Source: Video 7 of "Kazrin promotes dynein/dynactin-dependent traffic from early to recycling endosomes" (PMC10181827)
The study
The authors knocked out kazrin in mouse embryonic fibroblasts (kazKO MEFs) with CRISPR-Cas9, put back GFP-tagged kazrin C under a doxycycline-inducible promoter, and test what kazrin does in endocytic traffic and where it sits in the cell.

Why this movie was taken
It is one of two live recordings (with Video 6) that complement images of fixed cells. It shows the juxtanuclear region of kazKO MEFs moderately expressing GFP-kazrin C (doxycycline for up to 24 h, about 4-8 times the endogenous kazrin level). No drug treatment is mentioned. Single panel, greyscale; brightness reports GFP-kazrin C, and no second marker for endosomes, centrosome, microtubules or nuclei is shown. Confocal microscope, 63x oil objective, one image every 2.65 s; no clock is printed and the total duration is not stated. The file repeats frames (351 frames, about 83 distinct). Scale bar 2 µm.

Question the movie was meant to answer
How is GFP-kazrin C distributed in the juxtanuclear region of living cells, and does that distribution change over time; if any structures move, in which directions?

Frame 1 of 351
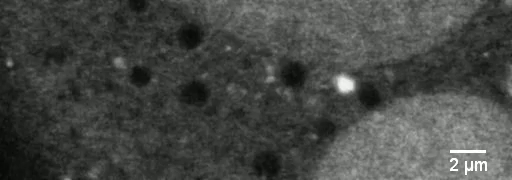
These fibroblasts lack their own kazrin and carry GFP-kazrin C instead, so the signal shows where the restored protein resides. After uptake, cargo enters early endosomes, and some of it moves inward along microtubules toward the recycling compartment that gathers around the centrosome beside the nucleus. In most cells dynein-dynactin drives that inward movement and kinesins drive outward movement. Kazrin is a scaffold-like protein linked to cell junctions and the cytoskeleton, and the experiment asks whether it occupies this juxtanuclear traffic hub and whether kazrin-bearing structures move to or from it.

At the start, GFP-kazrin C is spread through the cytosol, with a stronger diffuse pool in two large, smooth-edged domains that are probably nuclei, of one binucleate cell or of two neighbours. Between them, kazrin concentrates in one intense body about 1 µm across, far brighter than anything else. Its position suits a pericentrosomal assembly, but without a centrosome marker an endosome cluster or an overexpression aggregate remains possible. Much fainter, smaller puncta dot the nearby cytoplasm and could be kazrin on endosomes. Round organelles of 1 µm or more exclude the protein; they may be lipid droplets or swollen endolysosomes. One frame cannot show whether any of these pools exchange or move.

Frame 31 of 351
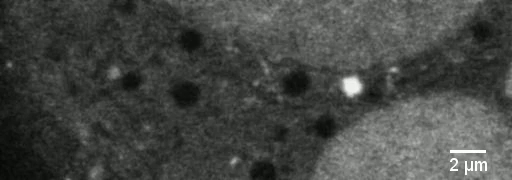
Kazrin's two visible cytoplasmic pools behave differently over these roughly 19 s. The intense body between the nuclei persists and shifts only about 0.4 µm, no more than neighbouring organelles do, so it is probably tethered or too large to diffuse freely. Its outline changes: a small lobe projects from its nucleus-facing side midway through, then it is compact again. Small kazrin-bearing structures joining or leaving it could do this, as could rotation of an uneven cluster; no complete arrival or departure is visible.

The faint puncta turn over much faster. A patch beside the body fades within about 10 s, short rows appear near the nuclear edge, and new puncta show up on the body's far side by the end. Endosomes on microtubules would move this way, but few puncta can be followed between images, so no net direction is established. The kazrin-free organelle touching the body has also faded, probably by leaving the focal plane.

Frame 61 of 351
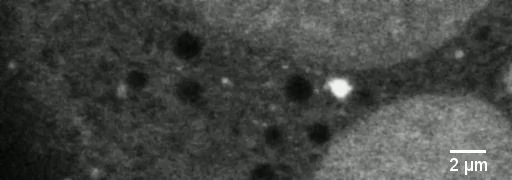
The juxtanuclear kazrin body keeps its integrity while its edge is remodelled repeatedly, as expected if small kazrin-bearing structures dock at or leave a stable centre. Over about 19 s it extends short projections toward the adjacent nucleus, rounds up, then extends new ones from its flanks. Faint material lies beside it before the late projection forms, hinting at arrival, but no punctum can be followed into it, and rotation remains possible. The body also shifts about 0.7 µm, closing on the neighbouring kazrin-free organelle; any tether is therefore looser than I suggested.

Peripheral puncta differ in mobility. One appears in the corridor between the nuclei, about 6 µm from the body, then stays nearly still for some 16 s. A dimmer patch remains beside another kazrin-free organelle, perhaps attached to it. Elsewhere, a brief row of puncta points roughly toward the body, probably marking a microtubule track, but net direction is still unresolved.

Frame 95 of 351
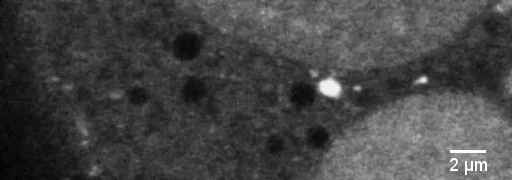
Kazrin-bearing structures now show directed travel along the corridor between the nuclei, the best evidence so far for microtubule transport to and from the juxtanuclear body. A dim punctum still lies about 7.3 µm away early on; then a brighter streak about 1.2 µm long appears near 6.5 µm, followed by a compact punctum at 5.1 µm. After one pause it closes to 4.1 and then 3.6 µm, stretching toward the body. If this is one structure, it comes about 3.7 µm nearer in about 13 s, with a fastest step near 0.6 µm/s, plausible for dynein; the streak links the positions, although a new structure entering focus remains possible. One image later the punctum is back at 5.2 µm and a small one lies about 1.6 µm from the body, roughly in line with it.

An endosome pulled inward could have shed a carrier and recoiled, or simply reversed, again at about 0.6 µm/s. No split was caught, and the small punctum could instead have left the body. A faint line between them may be a tubule or track.

Puncta also gather on the body's nucleus-facing side, and one remains, favouring exchange over rotation, though fusion is not seen.

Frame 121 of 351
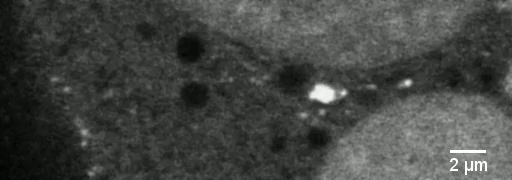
Kazrin traffic along the corridor between the nuclei is bidirectional, with an inward run at the end. Over about 16 s the bright corridor punctum holds near 5 µm from the juxtanuclear body, backs off to about 5.6 µm, then advances to about 4.7 µm, covering about 1.2 µm in the last 5 s. A cargo carrying both dynein and kinesin could reverse like this, so the earlier retreat needs no shed carrier or recoil; purified vesicles bearing the two motor types alone also run, pause and reverse (PMC10662051).

Closer in, small kazrin structures lie 2 µm or so from the body. A faint one then appears against its corridor-facing side, becomes a short streak, and ends as a distinct bead touching it. This fits docking by an endosome, but a tubule budding outward would look similar.

The body also grows a lasting point on its opposite flank, while two puncta become distinct about 1 and 1.7 µm away on its other side; they are too recent to call settled. The kazrin-free organelle that abutted it apparently slips about 1 µm toward the nucleus, so their contact was probably incidental.

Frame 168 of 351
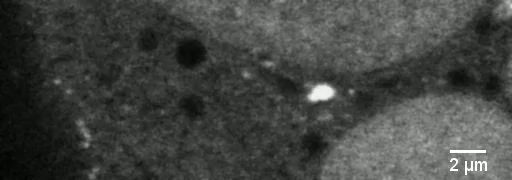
Kazrin traffic now appears on a second route, along the edge of the nucleus on the body's other side. Over about 10 s a punctum closes from roughly 3.4 to 2.3 µm of the juxtanuclear body and stretches. Meanwhile a lobe on the body's near flank becomes a beaded arm reaching toward it. About 5 s later the body is compact and a punctum lies 3.4 µm out. An endosome may have reversed as a tubule retracted, or a carrier may have pinched off; neither step is caught. Approaches on two sides favour a centre where tracks converge, probably pericentrosomal, over an inert aggregate.

In the corridor, the bead touching the body dims and is gone within about 10 s, through merging or loss of focus. The bright punctum holds 4.5 to 5.2 µm away for about 13 s, then is absent from the next image, 2.65 s later. Reaching the body in that time would need at least about 1.9 µm/s, which early endosomes can manage over long runs (PMC3167862), but no arrival is seen and loss of focus is as likely.

Puncta along the far cytoplasmic margin barely move throughout, suggesting a separate, anchored kazrin pool, perhaps cortical.

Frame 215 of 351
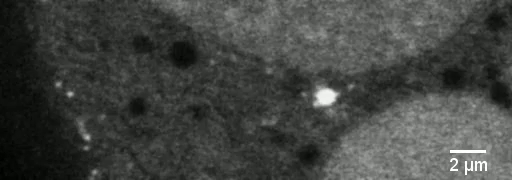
Kazrin structures along the nuclear edge shuttle back and forth rather than flowing steadily into the juxtanuclear body. Over about 29 s a punctum there lies 3.3 µm from the body, then 2.8, then 3.3 again. Two puncta follow, at about 3 and 2.2 µm, then one at 2.7 µm, which gives way to a streak nearly 1 µm long pointing toward the body. Only a faint spot remains, near 3.5 µm. If these are the same endosomes, opposing motors pulling and stretching them along a microtubule could explain it; no delivery is seen, so last interval's approach is weaker evidence for net inward traffic.

On the corridor side, a small punctum recurs 1.5 to 1.9 µm out, perhaps paused or loosely held. The body keeps a lobe on its cytoplasmic side for most of the interval and ends with several short points, one facing that punctum. This fits continuing exchange or tubulation at a stable core, though rotation could contribute.

The puncta at the far margin stay in place, supporting a separate anchored pool.

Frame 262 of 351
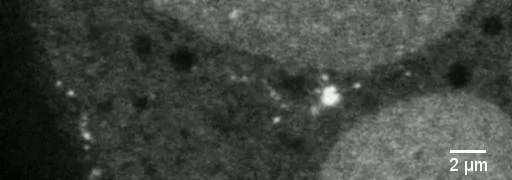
The juxtanuclear kazrin body opens into several parts, suggesting a cluster of kazrin-bearing membranes or subassemblies rather than one solid aggregate. It stays compact for about the first 10 s, then a faint tail grows roughly 1 µm into the cytoplasm. Over the next 10 s a lobe and short arms appear on its nucleus-facing side while the core shrinks and dims. By the end the core is bright and two-lobed again, with a bead where the tail was and a separate punctum about 1 µm away toward the nucleus. Tubules extending and breaking into carriers would give this order, but scission is not seen, and a tilt or focus shift could also expose parts.

Around it, kazrin puncta concentrate at recurring sites: about 3 µm out along the nuclear edge and in the cytoplasm, and near 4.5 µm in the corridor. One corridor-side punctum closes from about 2.2 to 1.7 µm without docking. A late curved row beside a kazrin-free organelle may mark a track or its membrane. Net direction remains unresolved; the marginal puncta stay put.

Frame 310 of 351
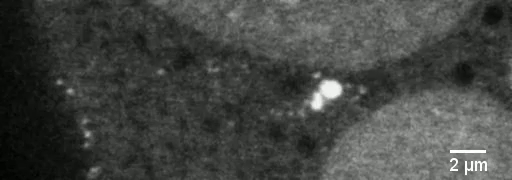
The juxtanuclear kazrin body grows and gains a lasting partner, but the partner is not seen to arrive from elsewhere. Over about 30 s, the bead on its cytoplasmic side, sitting where the tail had been, brightens into a second bright lobe with a bridge to the core. Their separation first falls from about 1.3 to about 0.8 µm, mainly because the core shifts toward the bead; by the end the core has moved back and they are about 1.2 µm apart, while the bead has drifted only about 0.4 µm. A part growing out of the body therefore fits better than docking, and the bead's persistence weakens my earlier suggestion of a carrier breaking away. Kazrin signal in body plus partner rises at least 1.6-fold, and short rows of puncta lead toward the partner, so delivery could feed it, but none is followed in; material rising into focus could also contribute.

On the nuclear side, a punctum bridges to the body, merges with its outline, then one reappears there about 8 s later, suggesting transient contact. Toward the corridor, a sharp point gives way to small beads 1 to 1.8 µm out, consistent with budding, although scission is unseen.

Farther off, a bright corridor punctum pauses near 5.6 µm for about 10 s and disappears. Another appears beside a kazrin-free organelle almost 10 µm away and hardly moves for 8 s before dimming. The marginal puncta remain fixed.

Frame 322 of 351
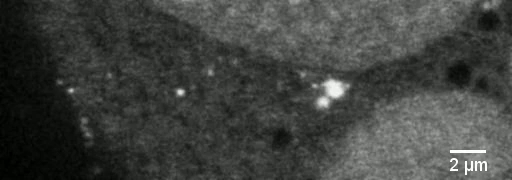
The juxtanuclear kazrin body changes shape on its nucleus-facing side in a way that resembles a carrier budding off. Over about 8 s a taper there lengthens into a short arm, and in the last image a separate bead lies 1.1 µm from the core, near where the arm's tip was. A tubule breaking would look like this, though a thin link could be too dim to see. A punctum farther along that nuclear edge recedes from about 1.2 to 1.9 µm, if it is one structure.

In that last image, however, signal from the body and partner drops by about a quarter, some marginal puncta fade and the cell's diffuse edge draws in by about 0.5 µm. A change of focus probably contributes, so the partner's dimming cannot be read as kazrin loss, and the apparent break is less secure. The partner has rounded up and stays about 1 µm away. Toward the corridor, beads 1.2 to 1.8 µm out disappear while the core keeps a point facing them, compatible with merging or loss of focus.

Out in the cytoplasm, the punctum that had paused beside a kazrin-free organelle appears to travel inward, from about 9.7 to 9.0 µm in one image interval; it pauses, then reaches 8.6 µm. This is probably an endosome in stop-and-go motion on a microtubule.

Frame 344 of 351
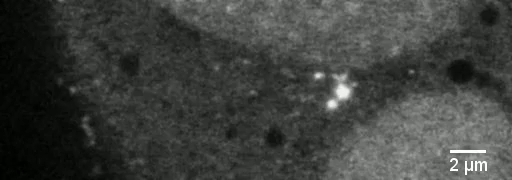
The juxtanuclear kazrin body resolves into a core with several attached parts, strengthening the case for a cluster of membranes or subassemblies over a single aggregate. In the first image interval the core shrinks, its partner fades and a hazy fan lies toward the nucleus, with nearly half the body's signal gone. At the same step the cell's diffuse edge draws in a further 0.8 µm or so, the marginal puncta almost disappear and kazrin-free organelles change, so a focus shift probably explains much of this opening. Afterward, with the edge steady, the fan condenses into a second lobe, then a short stalk with two arms, while core and partner regain brightness. Branched tubules would look like this, though continued refocusing could too. The partner stays about 1 µm away throughout, so its dimming was probably not kazrin loss.

Toward the nuclear edge, a punctum holds about 1.6 µm out for some 11 s and sharpens; it could be the earlier bead, but its origin is unresolved. Others 1.5 to 3 µm out vanish within about 3 s, with no docking seen.

The distant cytoplasmic punctum advances from 8.6 to 7.8 µm, then disappears as a dimmer one appears near 5 µm and stays there. One inward run would need about 1.2 µm/s, plausible for dynein, but identity is uncertain. The marginal puncta that remain visible have not moved.

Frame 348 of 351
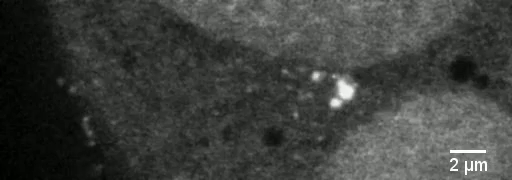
The juxtanuclear kazrin body gathers its spread parts back together within a single imaging step, about 2.65 s. The branched stalk facing the nucleus gives way to a broad lobe continuous with the core, with one small bead left just beyond it. Retracting tubules would look like this, and the bead could be a remnant or a carrier. The cell edge holds still over this step, so there is no repeat of the earlier large focus change, but a kazrin-free organelle or two fade, so a small one may contribute.

The core and its partner shift together by roughly 0.2 µm and stay about 0.9 µm apart, which supports a physical link between them. The punctum along the nuclear edge does not follow, and its distance widens from about 1.6 to 1.8 µm, so it is probably held separately.

Several faint puncta become visible about 3 to 3.5 µm out in the cytoplasm and near the nuclear edge, while the corridor punctum near 4 µm disappears. One step cannot show whether these are endosomes arriving, leaving or entering focus, so net direction stays unresolved. The marginal puncta remain fixed.

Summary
GFP-kazrin C occupies a diffuse cytosolic pool, a stronger diffuse pool in two probable nuclei, and cytoplasmic structures dominated by one intense body about 1 µm across between the nuclei. Over about 215 s, estimated from the imaging interval, this body persists while its edge extends and loses lobes, arms and beads. Small kazrin puncta, probably endosomes or carriers on microtubules, move around it. At about 42-74 s, one in the corridor between the nuclei apparently closes from 7.3 to 3.6 µm, retreats 1.6 µm in one step, and advances again. From about 90 s, others shuttle along the nuclear edge. At about 160-195 s, a bead grows beside the body into a second bright lobe, at the site of an earlier tail, and the total signal rises at least 1.6-fold. At about 199-202 s, the body dims and appears to open up just as the cell edge shifts and marginal puncta fade, so a focus change is involved; it then brightens and partly gathers together. Opposing dynein and kinesin activity around a pericentrosomal centre would explain the traffic, but motors, membranes and centrosome are unlabelled. Puncta along the cell margin stay nearly fixed.

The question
The movie answers partly. It clearly shows GFP-kazrin C concentrated in a persistent juxtanuclear body, with mobile puncta and diffuse cytosolic and probable nuclear pools (frames 1, 95, 215, 310, 348). The distribution changes in detail: puncta appear and disappear within seconds, and the body goes from compact (frame 1) to multipart (frames 310-348). Movement occurs both toward and away from the body (frames 70-121, 147-215). The best inward cases are the corridor run (frames 70-91, fastest step about 0.6 µm/s) and a distant punctum that leaves a pause and moves inward (frames 310-331). The best outward case is the corridor retreat (frames 91-95); the possible budding near frame 322 is weakened by the focus change. No structure is followed all the way into the body. Slow sampling, focus changes and a single field leave fusion, scission and net direction unproven. Endosomal or pericentrosomal identity is not tested here.

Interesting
1. The body's second lobe grows almost in place and, once formed, stays about 1 µm from the core and shifts with it at the end. The body could be clustered recycling membranes or a centrosome-associated assembly; an overexpression aggregate is less likely but possible. Confidence is moderate for a multipart structure, low for its identity. In the study's companion 3D views of fixed cells, small foci labelled for kazrin appear to adjoin or overlap transferrin-loaded endosomes, which favours membranes for the small puncta but does not identify this body. Pericentrin and transferrin-receptor markers, fast volumetric imaging, photobleaching and endogenous tagging would test this.

2. Kazrin puncta line the cell margin and barely move, while the diffuse cell edge behind which they first lay draws back by about 2.5 µm over the first 2 min and they become clearer; they fade near 200 s. They could mark adhesions or cortical sites. In the companion recording of GFP-kazrin C (Video 6), bright puncta line cell-cell borders, which suits a contact-site pool. Confidence is high for immobility, low to moderate for identity; edge retraction and focus drift are not separated. Paxillin and N-cadherin markers with TIRF would help.

3. The diffuse signal in the probable nuclei is about twice that of the cytoplasm throughout, yet in Video 6 the nuclei are dimmer than the cytoplasm. Nuclear enrichment is therefore not a general property of the fusion protein; it may vary with the cell, expression or freed GFP, or these domains may not both be nuclei. Confidence is high for the brightness difference here, low for its meaning. DNA staining, GFP-alone cells and blots for cleavage would test this.

